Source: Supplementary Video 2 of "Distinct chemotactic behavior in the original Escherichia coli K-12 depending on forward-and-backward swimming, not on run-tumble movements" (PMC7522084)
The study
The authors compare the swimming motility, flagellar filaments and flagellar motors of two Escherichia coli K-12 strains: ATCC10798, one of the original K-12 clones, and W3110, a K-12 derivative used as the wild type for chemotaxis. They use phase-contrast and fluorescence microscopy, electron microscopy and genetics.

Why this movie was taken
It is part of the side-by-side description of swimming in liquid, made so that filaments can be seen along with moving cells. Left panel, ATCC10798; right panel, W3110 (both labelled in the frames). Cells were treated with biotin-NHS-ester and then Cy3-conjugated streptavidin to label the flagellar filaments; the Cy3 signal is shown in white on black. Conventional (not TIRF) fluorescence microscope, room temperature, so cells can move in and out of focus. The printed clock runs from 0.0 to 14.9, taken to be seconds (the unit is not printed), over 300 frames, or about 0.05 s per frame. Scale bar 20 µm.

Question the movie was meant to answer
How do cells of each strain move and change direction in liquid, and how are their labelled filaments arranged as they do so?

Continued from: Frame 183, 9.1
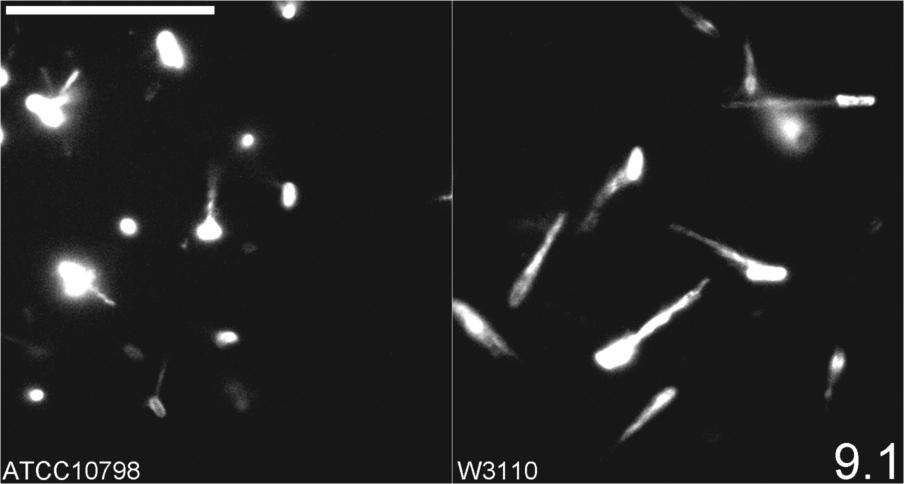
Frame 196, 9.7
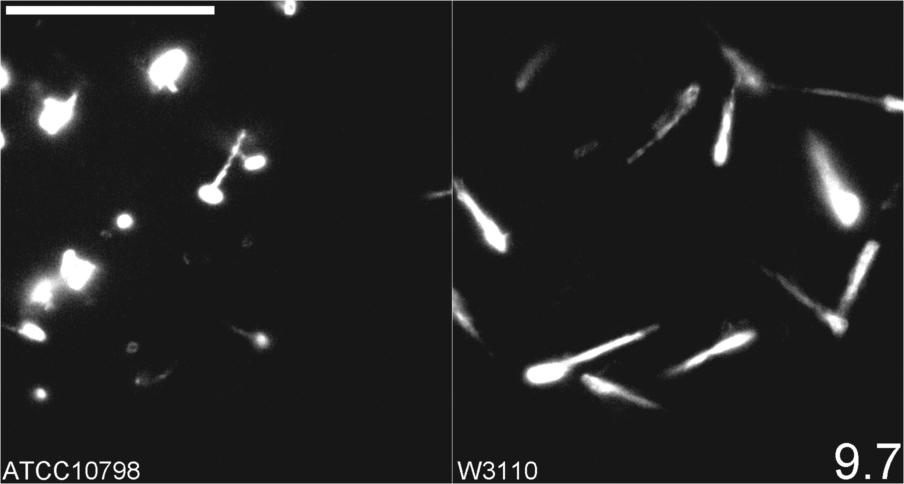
In ATCC10798, two cells converge with their filaments leading. The central cell advances about 3.5 µm (6 µm/s) toward its tail as that tail swings sideways; the right-hand cell, whose faint filament points toward it, covers nearly 5 µm (8 µm/s). The filaments briefly appear to meet near 9.6 without visibly joining the cells, so pulling remains likeliest. The cell that had been led by a long filament until 8.8 commits to its reversal: it runs about 3 µm body first by 9.4, the filament reappearing behind it, then stalls and blurs. That rules out a mere tilt and fits a motor that switched from pulling to pushing. Its lower neighbour reverses the other way, moving about 3.5 µm toward its filament before fading. The bright left-hand cells still barely advance.

W3110 bundles keep pushing at about 14–16 µm/s. The central runner's body swings between crosswise and steep several times while its tail holds course, strengthening the counter-rotation reading; its final V is a crossing. The loose-tailed cell shows a separate strand near 9.4, which disappears as it keeps running, perhaps rejoining the bundle or leaving focus. The blurred runner sharpens with its tail behind, confirming it had been out of focus.

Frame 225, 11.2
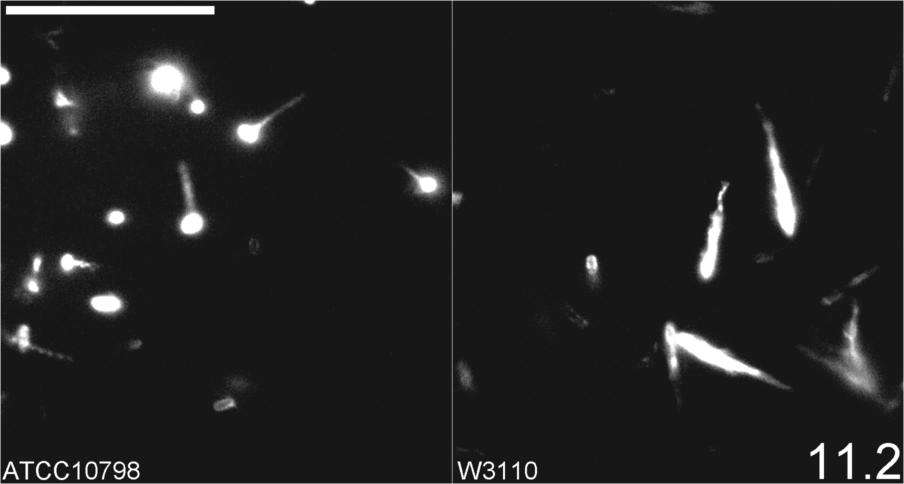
In ATCC10798, one cell completes a full cycle of reversals. The lower cell that had been led by its filament until 8.8 and then ran body first until 9.4 now turns tail-first again and travels about 13 µm (near 9 µm/s) behind a filament that swings slightly ahead of it. This fits one motor switching from pulling to pushing and back to sustained pulling, though rotation remains unseen. The converging pair pass without joining: one covers about 7 µm toward its long tail, the other a similar distance away, with a faint filament ahead. Near the right edge, a filament enters view before its body. The bright left-hand cell spreads two arms but barely advances; two rounded bodies at 10.5–10.7 suggest these arms may belong to two cells or a dividing one.

In W3110, a bright runner may tumble. It slows from about 15 to 6 µm/s by 10.7 as its tail splits and kinks, and the spread outlasts a neighbour's passing; another runner then obscures the outcome. Elsewhere bundles keep pushing, and one at about 7–8 µm/s trails a wavy strand, consistent with a helical filament.

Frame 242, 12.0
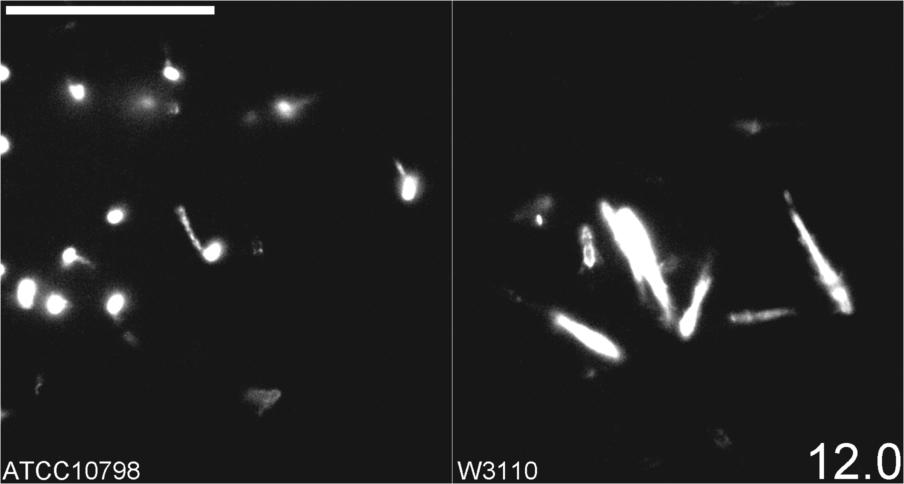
In W3110, two runners align without losing their bundles. The V at 11.2 is two cells: one turns about 40° while keeping near 16 µm/s, ending beside its thin-tailed partner with both bodies leading. Contact or shared fluid flow could align them, though a chance crossing is possible. The right-hand runner covers about 9 µm (near 12 µm/s) as side strands appear near its body, perhaps a loosening bundle that still pushes. The wavy-tailed runner holds about 7 µm/s.

In ATCC10798, two upper cells each swim about 4 µm toward their tails (5 µm/s), probably pulled by their filaments. The central cell, the one that had just swum 13 µm tail-first, stops and then moves about 3 µm away from its tail, mostly after 11.7, and hook or filament bends sharply; a switch from pulling to pushing fits. A bright tailless rod reorients from crosswise to upright with little travel, partly through an end-on view, so it rotates without a run. Two separate bodies emerge from the blurred left-hand cluster, favouring two cells there. A lone helical filament with no visible body lies nearly still near the left edge from about 11.7, its waves again about 1 µm apart, the tight form seen on swimming cells of this strain.

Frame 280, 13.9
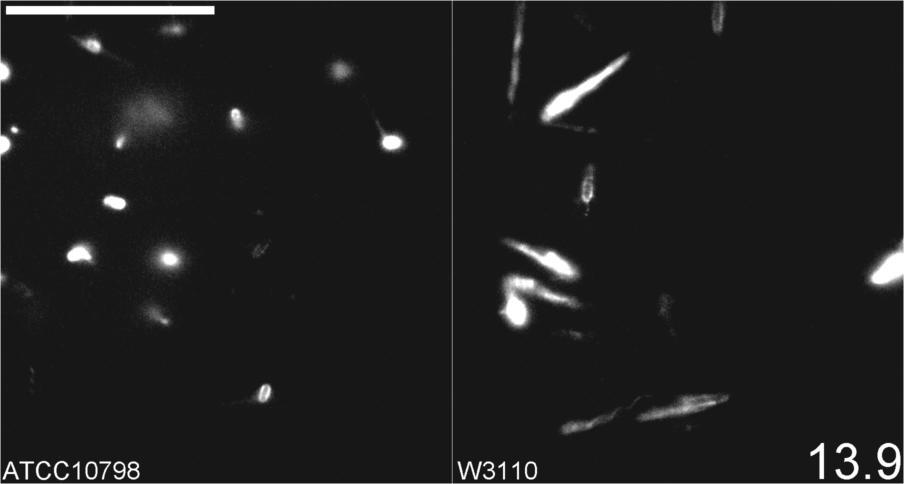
In ATCC10798, the central cell probably switches from pushing to pulling. Its body leads by about 2 µm until 13.0, then it travels some 6 µm (7 µm/s) in the direction its filament points; for a right-handed filament that would be clockwise to counterclockwise. That filament has meanwhile swung from one side of its path to the other. The filament fades as the body rounds and blurs, so its role after about 13.3 is inferred. The right-hand cell creeps nearly 5 µm (2.5 µm/s) toward its tail while its body flips crosswise, again fitting a pulling filament on a bent hook. A left-hand cell keeps short arms splayed and gains only about 1 µm; its shape hardly changes, so it may be stuck.

W3110 bundles sustain longer trips: one cell runs about 21 µm at 11 µm/s, body first, straight through a crossing. The aligned pair becomes one outline, so lasting contact cannot be judged; that runner then veers about 35° near 13.5 with its tail gathered. A tailless cell manages only 3 µm/s, so not every W3110 cell runs. Its hollow outline fits Cy3 labelling of the cell surface. The hooked shape at 13.9 is probably overlap.

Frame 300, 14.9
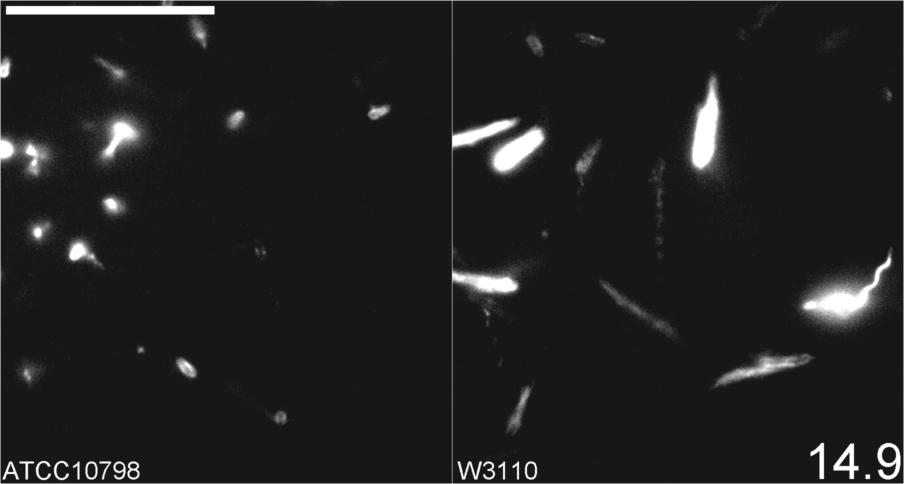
In W3110, the bright cell near the right edge probably tumbles. It gains only about 3–4 µm in 1 s while its filaments spread and loop from 14.3 to 14.6, then leave a bright, wavy helical tail and a short projection at the opposite end. Clockwise switching that breaks up a bundle would fit, though a second cell could contribute. The wavy tail has waves about 2.1–2.3 µm apart, the spacing of the normal run form, so by then this tail is probably ready to push again. Elsewhere bundles keep pushing: a faint cell trailing a beaded tail runs at about 13 µm/s, so a thin tail need not mean slow swimming. The W3110 cell called tailless earlier does carry a faint filament, about 6 µm at 14.4, and creeps body first at 2–3 µm/s. The hooked shape separates into two cells, confirming overlap.

In ATCC10798, the right-hand cell moves about 3 µm along its apparent filament, consistent with pulling, but the filament also points to a blurred neighbour, so its owner is uncertain. The lower cell instead moves about 3 µm body first, its faint tail behind. The upper-left cell's filaments point both ways along its body and swing as it shifts about 3 µm.

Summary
E. coli swims by turning helical filaments with rotary motors. From other work, counterclockwise rotation bundles normal left-handed filaments and pushes the cell (a run), and a clockwise switch breaks up the bundle. W3110 followed this pattern: most cells swam body first at roughly 8–17 µm/s with tails trailing. Likely tumbles were few (near 10.7 and 14.3–14.6); the star shapes at 0.0 and most V, Y and T shapes were crossing cells. ATCC10798 cells usually showed one or a few thin filaments and moved at about 2–9 µm/s, both body first and filament first. One lower cell reversed near 2.4, 3.5 and 6.2. Another was followed for almost 9 s: about 27 µm apparently filament first along a smooth arc (5.2–8.8, the filament partly hidden), about 4 µm body first, 13 µm filament first (9.8–11.2), about 4 µm body first, then 6 µm filament first from 13.0. Their filaments also differ in shape: waves about 1.0 µm apart in ATCC10798 (0.2, and a lone filament after 11.7) against 2.1–2.6 µm in W3110. Companion close-up movies show the two strains' filaments coiled in opposite hands, so those of ATCC10798 are right-handed, the hand of the known curly form [PMC3605589]. Single motors that pull when counterclockwise and push when clockwise would then explain the reversals, but rotation was never resolved here. Bright multi-armed ATCC10798 cells swung their filaments with little travel, though some were probably overlapping cells.

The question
The movie answers this partly. W3110 swims in body-first runs behind gathered filaments and changes direction by gentle curving, with occasional probable tumbles. The tapered tails at 3.9, 6.7 and 9.1 show the arrangement, and the looping filaments at 14.3–14.6 show a probable disrupted bundle. ATCC10798 moves more slowly, with one or few tightly coiled filaments, and turns by backing up along its filament axis rather than by tumbling into a new run; the lower pair around 3.9–4.3 and the long-tailed cell from 8.1 to 13.9 show this best. The authors' phase-contrast movie is captioned with the same contrast, 180° reversals against run and tumble. Rotation direction is unresolved. Defocus hides filaments, and few cells were followed, so filament numbers and switching rates cannot be compared.

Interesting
First, ATCC10798 bodies often lay crosswise to leading filaments (5.1, 7.8). A pulling filament on a sharply bent hook, or a body rolling against its filament, could do this, giving reversals a way to reorient the cell: the long-followed cell left each reversal along a new line. Moderately sure of the posture, less of the cause. Test: fast two-colour imaging of body and filament, with hook-stiffness mutants and CheY deletion. Motors locked counterclockwise should leave right-handed filaments only pulling, so body-first swimming should vanish.

Second, a W3110 cell with a strand split from its main tail kept running at about 13–14 µm/s (8.4–9.7). Partial unbundling, perhaps one motor switching or slowing, may not stop a run. Moderately sure; a second cell was excluded only when it swam clear. Test: high-speed filament imaging in sparse cultures, relating separated filament number to speed and turn angle.

Third, at 12.0 a W3110 runner turned about 40° and lined up with a partner. Fluid flow or contact could align them, but chance is plausible, so confidence is low. Test: three-dimensional tracking of many encounters against simulated random crossings.

